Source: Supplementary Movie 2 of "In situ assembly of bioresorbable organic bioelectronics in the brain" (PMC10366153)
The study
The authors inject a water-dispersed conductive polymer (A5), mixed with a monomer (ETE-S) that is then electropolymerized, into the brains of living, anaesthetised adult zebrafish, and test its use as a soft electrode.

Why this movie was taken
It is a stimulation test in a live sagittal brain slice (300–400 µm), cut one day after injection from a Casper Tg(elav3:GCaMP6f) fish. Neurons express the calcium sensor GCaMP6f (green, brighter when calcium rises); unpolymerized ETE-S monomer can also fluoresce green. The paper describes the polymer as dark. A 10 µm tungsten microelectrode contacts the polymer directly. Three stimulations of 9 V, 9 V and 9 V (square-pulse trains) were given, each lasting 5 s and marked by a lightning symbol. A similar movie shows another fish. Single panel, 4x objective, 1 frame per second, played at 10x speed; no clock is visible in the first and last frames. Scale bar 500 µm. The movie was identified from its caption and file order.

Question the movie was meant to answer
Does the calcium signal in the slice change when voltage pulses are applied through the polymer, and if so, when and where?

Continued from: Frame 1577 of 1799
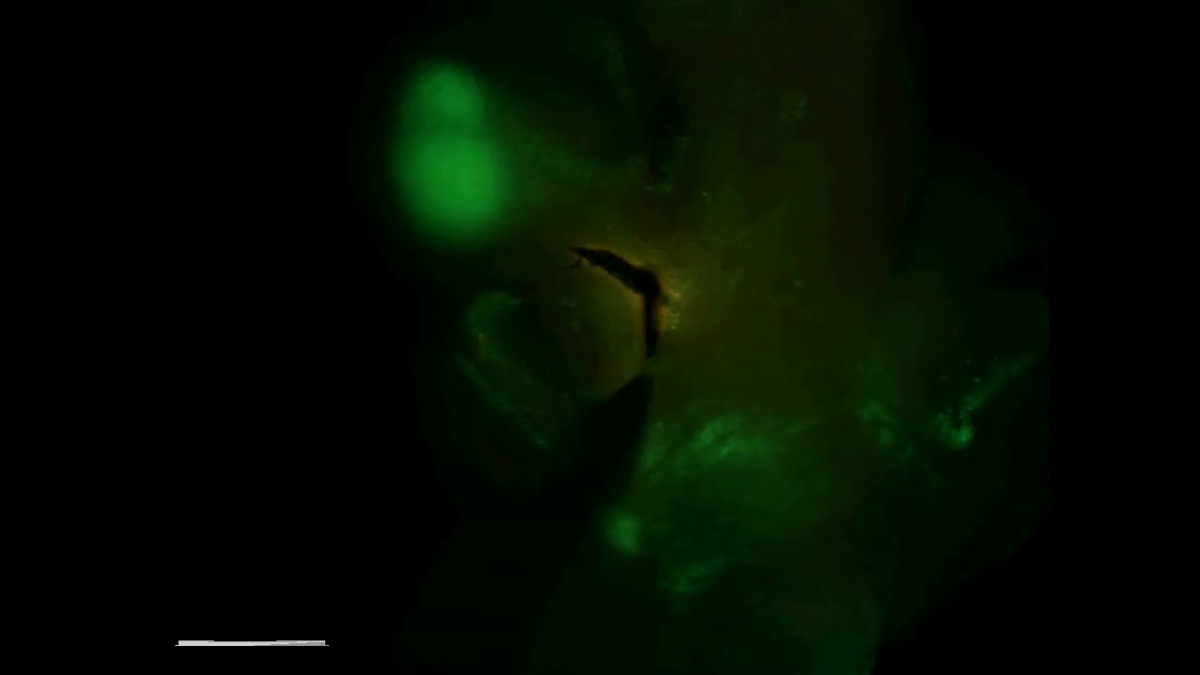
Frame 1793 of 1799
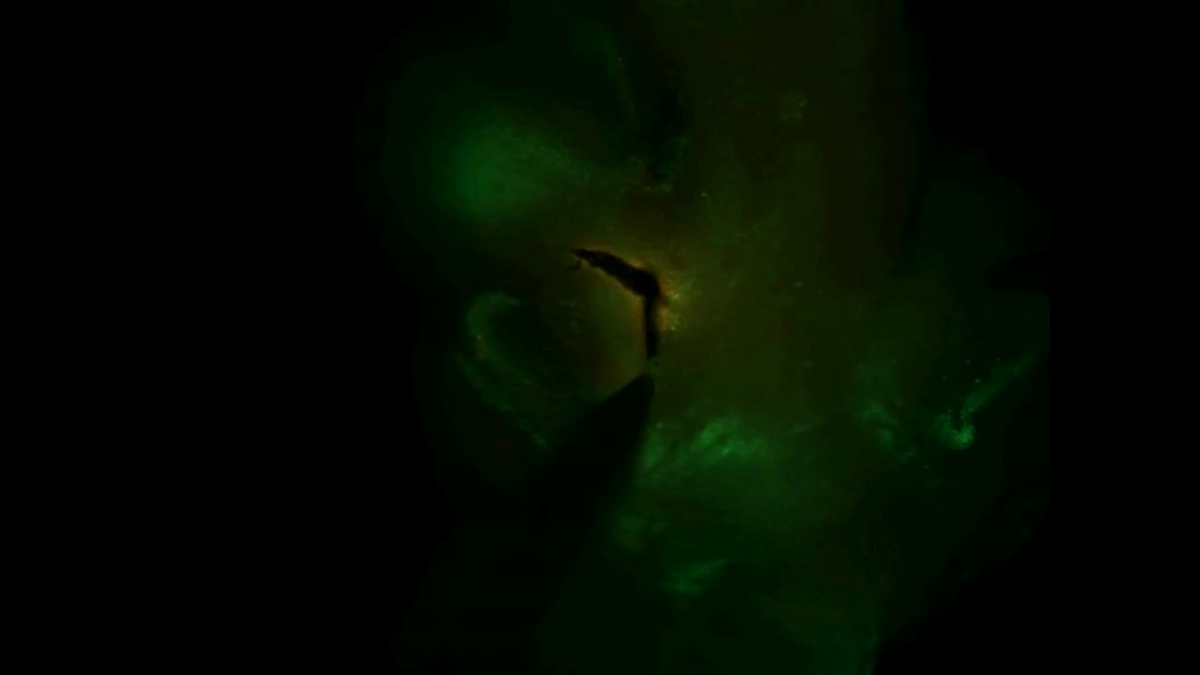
The neighbouring lobe's neurons complete their recruitment after the third train, then clear most of their calcium. By about frame 1600 GCaMP6f has filled the groove and advanced part of the way along the inner flank, so the excitation again outlasts the pulses. The larger outer group is already falling by 1613, the smaller group follows, and the inner flank fades last, leaving a weak inner glow that still sits above the earlier resting speckle at 1793. Calcium clearance here roughly follows the order of recruitment. The neck brightens only weakly and no bright front travels down it, unlike after the first train, and the third band gives only a brief, faint glow at its outer end around 1625-1650. Perhaps those cells are still partly refractory, or the drive reaching them is weaker.

The patch across the shaft is nearly gone by 1649, and the electrode-side band stays at rest, so the lobe sustains itself without visible activity in either. An afterdischarge or a spreading depolarization could both do this; calcium imaging alone cannot decide.

Across the movie, each train evoked calcium rises in particular cell groups rather than in tissue lining the polymer. Leakage from the electrode shaft remains untested as a contributor.

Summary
The slice keeps local circuits alive, and GCaMP6f reports calcium entering neurons as they depolarize. Pulses recruited particular cell groups, whose calcium mostly stayed high after stimulation and then cleared. Each 5 s symbol spans 25-29 frames, so the file holds about five to six per second of real time.

Neurons rested until the first train (about frames 450-477), when the electrode-side band and a patch across the shaft responded, then the neighbouring lobe. After the symbol vanished, excitation moved down the lobe's neck and a third band lit up (517). Most recovery was complete by about 676. The second train (about 1079-1107) strongly drove the band and more weakly the patch, but not the lobe; the band recovered by 1209. One small spot in the patch then brightened abruptly without a visible stimulus (1228, fading by about 1330). With the third train (about 1529-1557), the band responded weakly and briefly, while the lobe kept climbing afterwards and was still above rest at 1793; the third band barely glowed.

Recurrent firing or spreading depolarization probably sustained the signals.

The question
The movie answers partly. It clearly shows calcium rising with each of the three trains, after a stable baseline: onsets near frames 449, 1079 and 1529. All three begin within about half a second of the symbol. A slight lead over the symbol occurs every time and is probably frame blending. Responses appear in the band, patch and lobe, and mostly outlast the pulses, although the band was already falling by 1545 during the third train. The lobe fails on the second train.

Whether the polymer carries the effective current is not shown. Tissue lining it barely changes, leakage from the electrode shaft is possible, and there is no electrode-only control. In the study's companion movie, where the electrode touched the capillary outside the slice, trains also evoked rises, some next to the polymer, so contact between the electrode and the slice is not always needed. Another companion slice, recorded without pulses after earlier stimulation, shows spontaneous rises, so single events need caution. One slice cannot show reliability.

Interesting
1. The lobe responds, fails about 105-125 s later, then responds again about 180-215 s after its first response. The band answers strongly after the first pause but only weakly after the next, shorter one (75-90 s). This suggests refractoriness or depressed synapses lasting a minute or more, with each population on its own clock, or drive near threshold. I am confident of the pattern, unsure of the cause. Varying the interval between trains while recording field potentials, with and without glutamate-receptor blockers, would help separate these.

2. In the lobe's neck, a slow front moves inward after the first train (about 481-510), at roughly 40 µm/s (2-3 mm/min). That is within the range reported for spreading depolarization (PMC9410770) and below typical seizure-front speeds in rat slices (PMC8797236), but the cells recover within tens of seconds. Movement is clear; mechanism is uncertain. Extracellular potassium and DC-potential recordings could distinguish them, since spreading depolarization should produce a large negative shift and potassium surge.

3. A spot of about 50 µm beside the shaft brightens between the second and third trains without a visible symbol. It could be a delayed afterdischarge, spontaneous firing or electrode irritation. I am sure of the rise, not of its trigger. Recording the stimulus output, repeating with an electrode present but unpowered, and applying tetrodotoxin would test this.

